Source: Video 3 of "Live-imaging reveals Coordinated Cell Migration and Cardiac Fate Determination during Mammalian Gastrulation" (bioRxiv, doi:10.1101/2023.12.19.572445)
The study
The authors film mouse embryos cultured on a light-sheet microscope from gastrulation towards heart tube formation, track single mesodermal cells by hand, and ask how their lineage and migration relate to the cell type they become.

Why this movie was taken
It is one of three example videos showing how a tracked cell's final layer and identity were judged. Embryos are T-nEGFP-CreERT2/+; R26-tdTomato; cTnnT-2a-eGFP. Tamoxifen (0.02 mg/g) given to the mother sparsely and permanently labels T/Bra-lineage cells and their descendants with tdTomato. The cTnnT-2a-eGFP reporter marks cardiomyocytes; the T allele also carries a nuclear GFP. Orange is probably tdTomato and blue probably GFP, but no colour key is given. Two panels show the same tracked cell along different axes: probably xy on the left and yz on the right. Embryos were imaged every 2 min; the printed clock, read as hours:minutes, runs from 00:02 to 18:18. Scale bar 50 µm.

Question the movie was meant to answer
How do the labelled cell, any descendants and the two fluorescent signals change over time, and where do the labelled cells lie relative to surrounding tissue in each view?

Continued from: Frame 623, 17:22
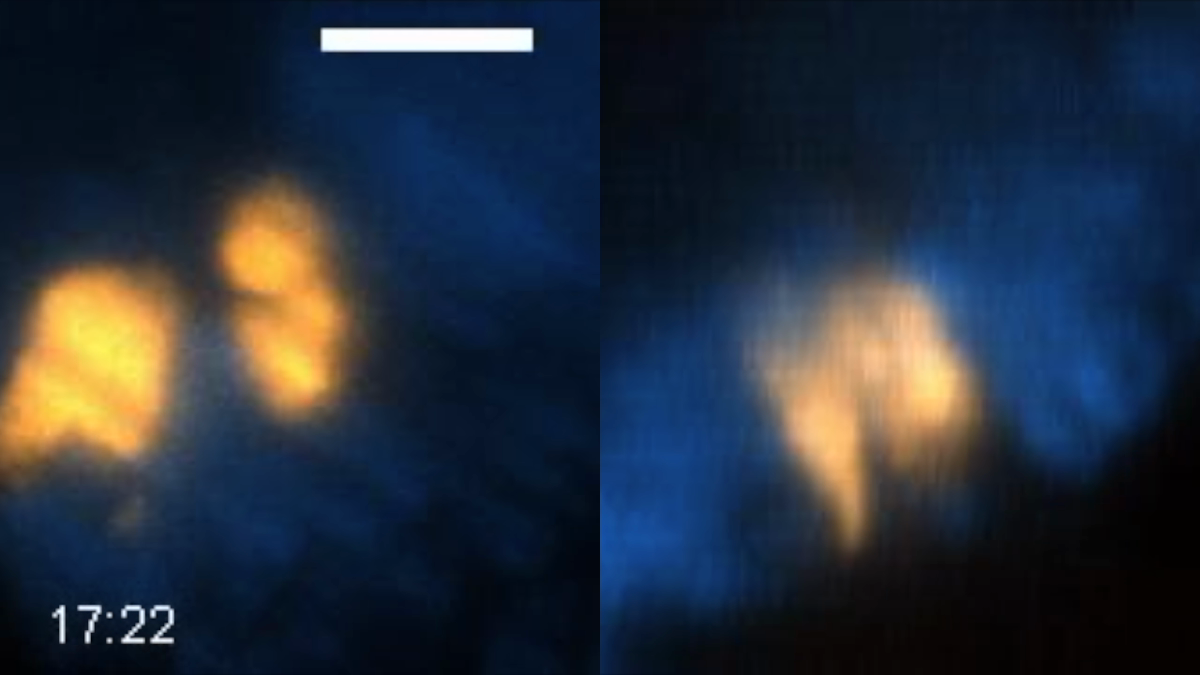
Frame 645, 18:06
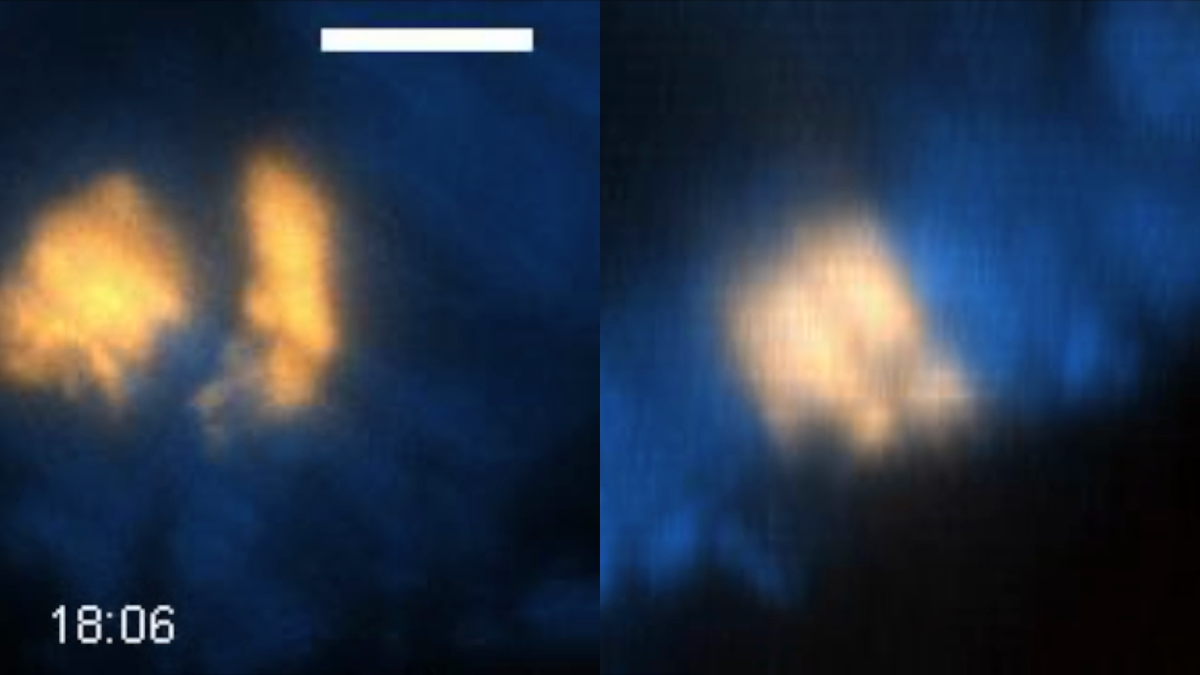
The tracked daughter's two cells change from reaching toward the tissue boundary with a spike to lining it with a broad base, as if settling into the layer. Through depth, the spike shortens and splits into blunt prongs by 17:30 to 17:34. The base then widens along the dark edge from 17:50, and by 18:06 it spans about 45 µm, nearly flush with the flanking GFP band. Adhesive spreading probably drives this, though pressure from neighbours could also mould the pair. In plane the pair narrows to a column about 20 µm wide, its dividing cleft no longer distinct, which suggests broad contact or overlap rather than fusion.

The sister's daughters regrow a blunt process by 17:42, near the earlier faint remnants, and withdraw it by 18:06. Those remnants may therefore have been thin living process rather than failed adhesions. Fine strands now extend from the tracked pair toward them, but a gap remains.

GFP within the pair's outline rises through depth from about four-fifths of the neighbouring band before division to equal it or slightly exceed it by 18:02. That fits the pair switching on the cTnnT reporter while joining the myocardial layer, but signal from overlapping neighbours still contributes, so expression is favoured rather than proven.

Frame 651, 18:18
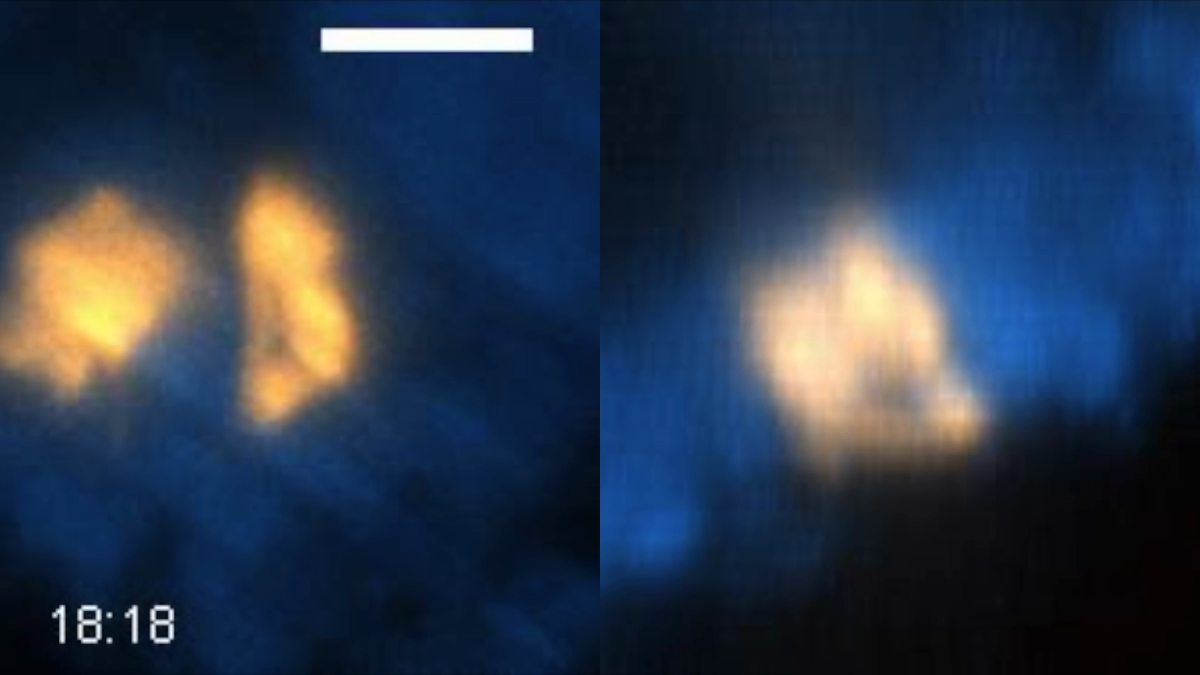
The tracked daughter's two cells keep building their foothold at the edge of the GFP band, turning exploratory strands into a broader lobe. The fine strands lengthen by 18:10, fill in as a broad lobe by 18:14 and stay thick at 18:18, so they were forerunners of spreading, probably actin-driven, rather than remnants; two time points are too few to call the lobe lasting. It curls round a small dark space, and a dim hollow about 10 µm wide appears near the base in depth. This could be a gap between the two cells or a process wrapping an unlabelled neighbour. The base stays about 45 µm wide and flush with the dark edge.

The sister's daughters shorten their fringed processes into a compact, angular mass, still about 12 µm away.

The movie thus ends with four descendants in two adjacent pairs in view; the branch that left after the 01:34–01:38 division is not followed. The tracked pair lies within the GFP band, and GFP inside its outline is as strong as in the band beside it. This favours myocardial identity, in line with the opening title, but overlap still leaves reporter expression in the individual cells short of proof.

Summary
Mesodermal cells reach the forming heart by crawling, dividing and settling among differentiating neighbours. Permanent tdTomato traces T/Bra ancestry, while cTnnT-driven GFP reports current cardiomyocyte differentiation. The opening title names the tracked cell a myocyte progenitor. It divided first at 01:34–01:38, after rounding, and its daughters parted to 60 µm within about 20 minutes; one left along the field's edge. The tracked daughter then spent about seven hours extending and withdrawing processes, probably through actin assembly and actomyosin contraction. It rounded and divided at 08:46–08:50. These second-generation sisters re-spread but stayed within about 40–55 µm in plane, with repeated contact. Diffuse GFP appeared around them from about 12:14 and rose steadily to the end, probably as neighbours differentiated. The sister divided at 15:34–15:38 and the tracked daughter at 16:42–16:46, leaving four descendants in two adjacent pairs. Complete cycles lasted about 7 h 10 min, 6 h 50 min and 7 h 55 min. The tracked pair then changed from probing with spikes to a broad base along the GFP band's dark edge, about 45 µm wide by 18:06 and still there at 18:18. This looks like migrating mesoderm settling into tissue, although final integration is not shown.

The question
The movie answers this largely. tdTomato persists through three rounds of division, from one founder (00:02) to four descendants in view (18:18), plus a first-generation sister that is not followed. GFP is undetectable early, faint nearby at 13:02 and clear in surrounding tissue at 15:50 and 18:18. In plane, the descendants form two neighbouring pairs within weakly GFP-positive tissue. Through depth, the tracked pair lies between GFP regions with its base at the dark edge, which favours a myocardial position. Weak GFP follows the tracked daughter's tail beyond the band at 16:14–16:22 and one progeny's spike at 17:10–17:22, and by 18:02 GFP inside the pair equals that of the band. The pair therefore probably carries some reporter, but blur and overlap prevent proof. The sister's daughters show no clear GFP of their own and are not clearly placed in depth.

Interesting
1. Sisters from the first division part to 60 µm by 01:58, and a cell that is probably the departing one is about 100 µm away by 04:42. Sisters from the second stay within about 55 µm, and those from the third remain pressed together. Dispersal may shrink as the tissue becomes crowded or adhesive. I am sure of the early separation and later proximity, but not the cause, and this is one lineage. Measuring sister spacing across many clones, with mosaic N-cadherin loss, could test adhesion against confinement.

2. The tracked daughter withdraws its tail from the tissue edge before dividing (16:30), and its progeny reach that edge again by 17:22. Division may let cells re-choose their position without losing the layer. The sequence is fairly clear, but the boundary's nature is unknown. Membrane, laminin and mitotic markers, followed by blocking division, could test this.

3. Thin threads precede broader spreading at the same site at 09:18–09:34 and 18:06–18:14, with similar flecks at 07:10. They may guide re-spreading as filopodia or retraction fibres. My confidence is moderate, because faint processes are near the detection limit. Faster imaging with LifeAct and an adhesion marker, plus laser cutting of threads, could test whether they set direction.

